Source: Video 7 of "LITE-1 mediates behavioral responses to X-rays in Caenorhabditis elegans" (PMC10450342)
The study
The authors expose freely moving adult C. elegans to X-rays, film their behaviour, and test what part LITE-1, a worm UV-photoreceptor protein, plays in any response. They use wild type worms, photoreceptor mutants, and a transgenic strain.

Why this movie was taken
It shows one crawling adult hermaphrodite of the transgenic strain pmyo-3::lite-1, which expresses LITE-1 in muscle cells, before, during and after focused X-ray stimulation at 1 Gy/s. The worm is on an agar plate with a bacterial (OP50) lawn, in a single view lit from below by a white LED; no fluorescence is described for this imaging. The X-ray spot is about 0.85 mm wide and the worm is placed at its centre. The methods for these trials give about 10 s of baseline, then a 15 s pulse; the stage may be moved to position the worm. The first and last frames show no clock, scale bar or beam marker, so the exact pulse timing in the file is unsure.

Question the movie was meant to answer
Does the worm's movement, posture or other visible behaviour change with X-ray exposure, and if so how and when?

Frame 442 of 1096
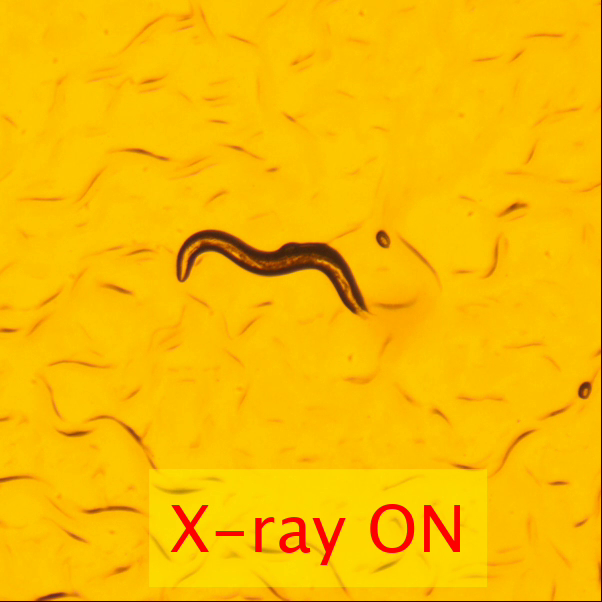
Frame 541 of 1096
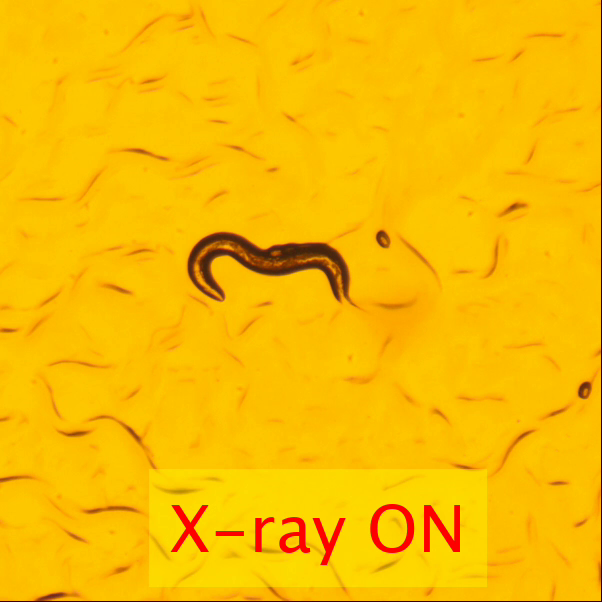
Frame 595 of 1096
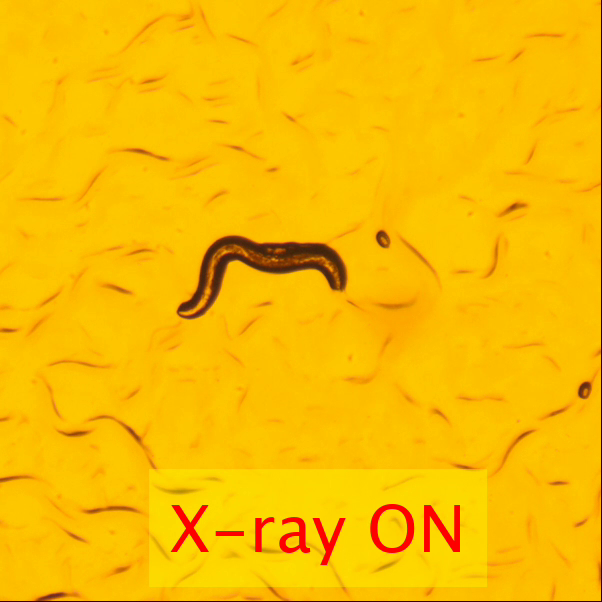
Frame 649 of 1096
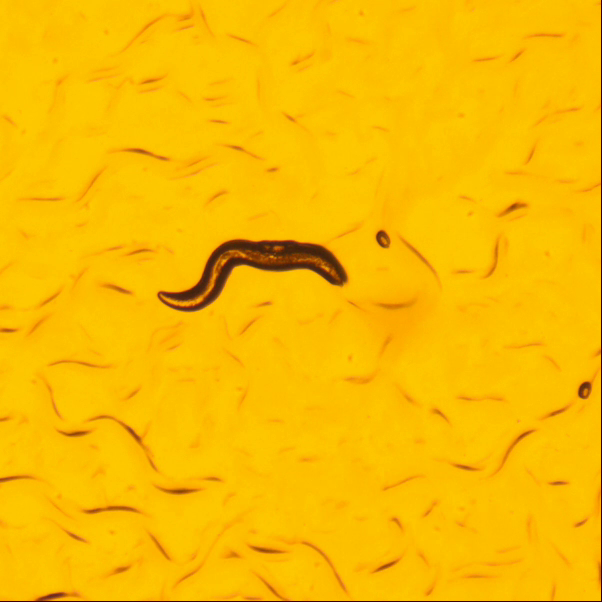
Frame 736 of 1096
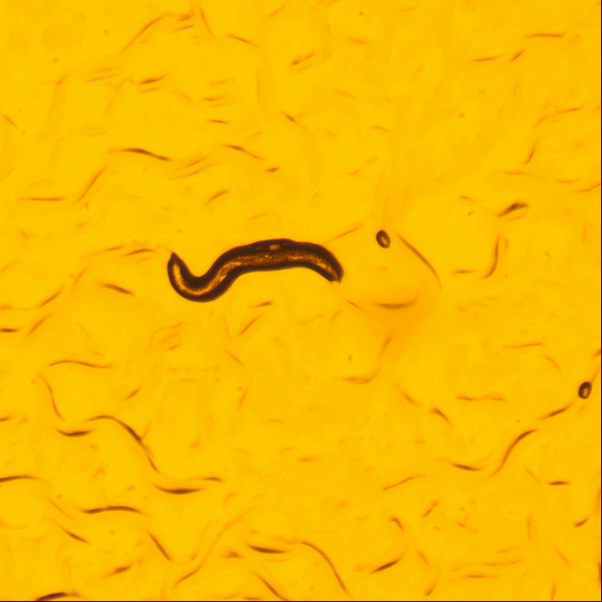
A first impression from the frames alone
The head stays fully mobile while the trunk is held short and nearly fixed. Seen: during and after the pulse the head curls dorsally, unbends, hooks ventrally and searches, while the egg-bearing midbody and rear barely change shape. Established: the myo-3 promoter is also active in head body wall muscle, so promoter expression alone does not predict sparing. Inference: the head motor circuit may override weak excitation, transgene level may vary (especially if the array is mosaic), or dose may be lower there, because the 0.85 mm beam is comparable to the worm's extent and the head lies near its edge. The tail was also near the edge yet the rear shortened, which argues mildly against geometry alone.

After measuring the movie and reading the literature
X-rays stiffen worm's trunk, head keeps moving
In the single worm that could be measured (1 of 1), with muscles made X-ray-sensitive, the middle and rear shortened by about a quarter and moved little after the pulse, while the front 40% shortened little by gut landmarks and the head kept bending; why is untested.

The tests that would give a cause could not be run: this movie has no beam mark, and the only even-dose movie of the strain is too coarse to tell head from tail. What follows is one worm (1 of 1).

The worm carries a light and X-ray sensor in its muscles. The first reader said its head stayed fully mobile while the trunk was held short and nearly fixed. Measurement supports the pattern, with limits.

I outlined the worm in every decoded frame, drew its midline and followed gut landmarks. The plate does not drift and no kept frames repeat. X-rays are labelled on from frame 261 to 647. The worm shortens from about 80-120 frames into the pulse, 258 to 217 px, and does not recover. The loss is uneven: midbody 28%, rear 22%, front 113 px 4%. Midbody goes first. After the pulse, head bending is 8.7-17.8 degrees per 10 frames against 10.2 before, while midbody falls from 4.0 to 0.7-1.8 and rear from 4.2 to 0.4-1.3.

Against the reading: the trunk still bends until about frame 600. In a quiet spell before the pulse the midbody was just as still, so lasting shortening is the better evidence. Head bending was slightly reduced during the pulse and in one of four later windows, so 'fully' is too strong. The front widened 11-18% and its computed volume rose, and one front segment shortened 11%, so some front contraction may be missed. About three bends, judged by eye, run back through the front trunk and fade near the egg-bearing region.

Cause is inferred only. The 0.85 mm beam is roughly a worm length. A rearward beam would explain the pattern; one centred as in Methods would not, since the rear shortened. A resistant head circuit is possible, but in Video 5, under even dose, later bends involve most of the body and no head-only state could be scored. A mosaic transgene is unlikely in this integrated line.

The paper says 'partial paralysis' for this movie and plots whole-body bends and eggs, not regions. The nearest work opened reports about 15% whole-body shortening with paralysis and egg ejection in worms expressing the same protein in muscle; head waves continuing past a disabled midbody are also known. What remains new is a regional pattern in one worm, confounded by beam position. Moving the beam along the body, or regional length under even dose, would settle it.

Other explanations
1. Front muscle or head circuit resists or overrides the drive (about 20%). For: the asymmetry is not what a centred beam predicts; head muscle has its own innervation (established knowledge). Against: no lasting head-only pattern under even dose in Video 5, though not scorable; no calcium or expression data.
2. Front contracts too but gut landmarks miss it, with the head circuit still bending it (about 10%). For: front width up 11-18%, 44-91 px -11%. Against: total length loss is accounted for by midbody and rear.
3. Uneven transgene level (about 10%). A mosaic array is unlikely: xuIs98, 'Is' denoting an integrated array; uneven expression of an integrated array remains possible.
4. Egg load and vulval/uterine contraction stiffen the midbody (about 7% as sole cause). For: starts at the egg-bearing midbody. Against: the rear also shortens.
5. Artefact or quiet dwelling (about 3%). For: the quiet baseline trunk is as still. Against: 16% shortening, absent in quiet baseline.

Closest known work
Nearest: PMC13419714 (opened, passages): LITE-1 in body-wall muscle, diacetyl stimulus; near-complete paralysis, about 14.8% shortening, egg ejection, also in a lite-1 background. Same: receptor, tissue, whole-body shortening close to 16% here. Left as new: the regional difference, seen in 1 worm.
PMC10450342 (source, opened, passages): same worm; 'partial paralysis', no regions.
PMC5780042 (opened, passages): disabling midbody muscle near the vulva leaves head waves running, decoupled from the tail (7 of 10 worms); inhibition at 50-65% paralyses the tail. Same: head bends continue ahead of a disabled midbody. Differs: relaxation or lesion, placed on purpose.
PMC7755287 (opened, passages): the xuIs98 strain, UV paralysis screen; no regions in passages read.
PMC11317515 (opened, passages): muscle ChR2, length to 70.8%, 'partial to complete paralysis'; no regions in passages read.
PMC10486475, PMC8049432 (levamisole) and PMC10121051 (cholinergic shrinkage), opened in passages: no head-sparing statement found.
Edwards 2008 and Gong 2016 were not found by my searches and not read.

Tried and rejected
Duplicate frames or plate drift: rejected. Head shortening as much as the trunk (the stated refuter): not seen by landmarks, but weakened by the width and volume rise. Mosaic array: unlikely by strain name. Placing the beam from the red circle in Video 1: unusable; about 203 px wide against a worm about 117 px long, larger relative to the worm than in Fig. 3. Plate eggs as a ruler: segmentation unreliable. Automatic tracking of Videos 5 and 6: failed; Video 5 then localised by background subtraction and read by eye.

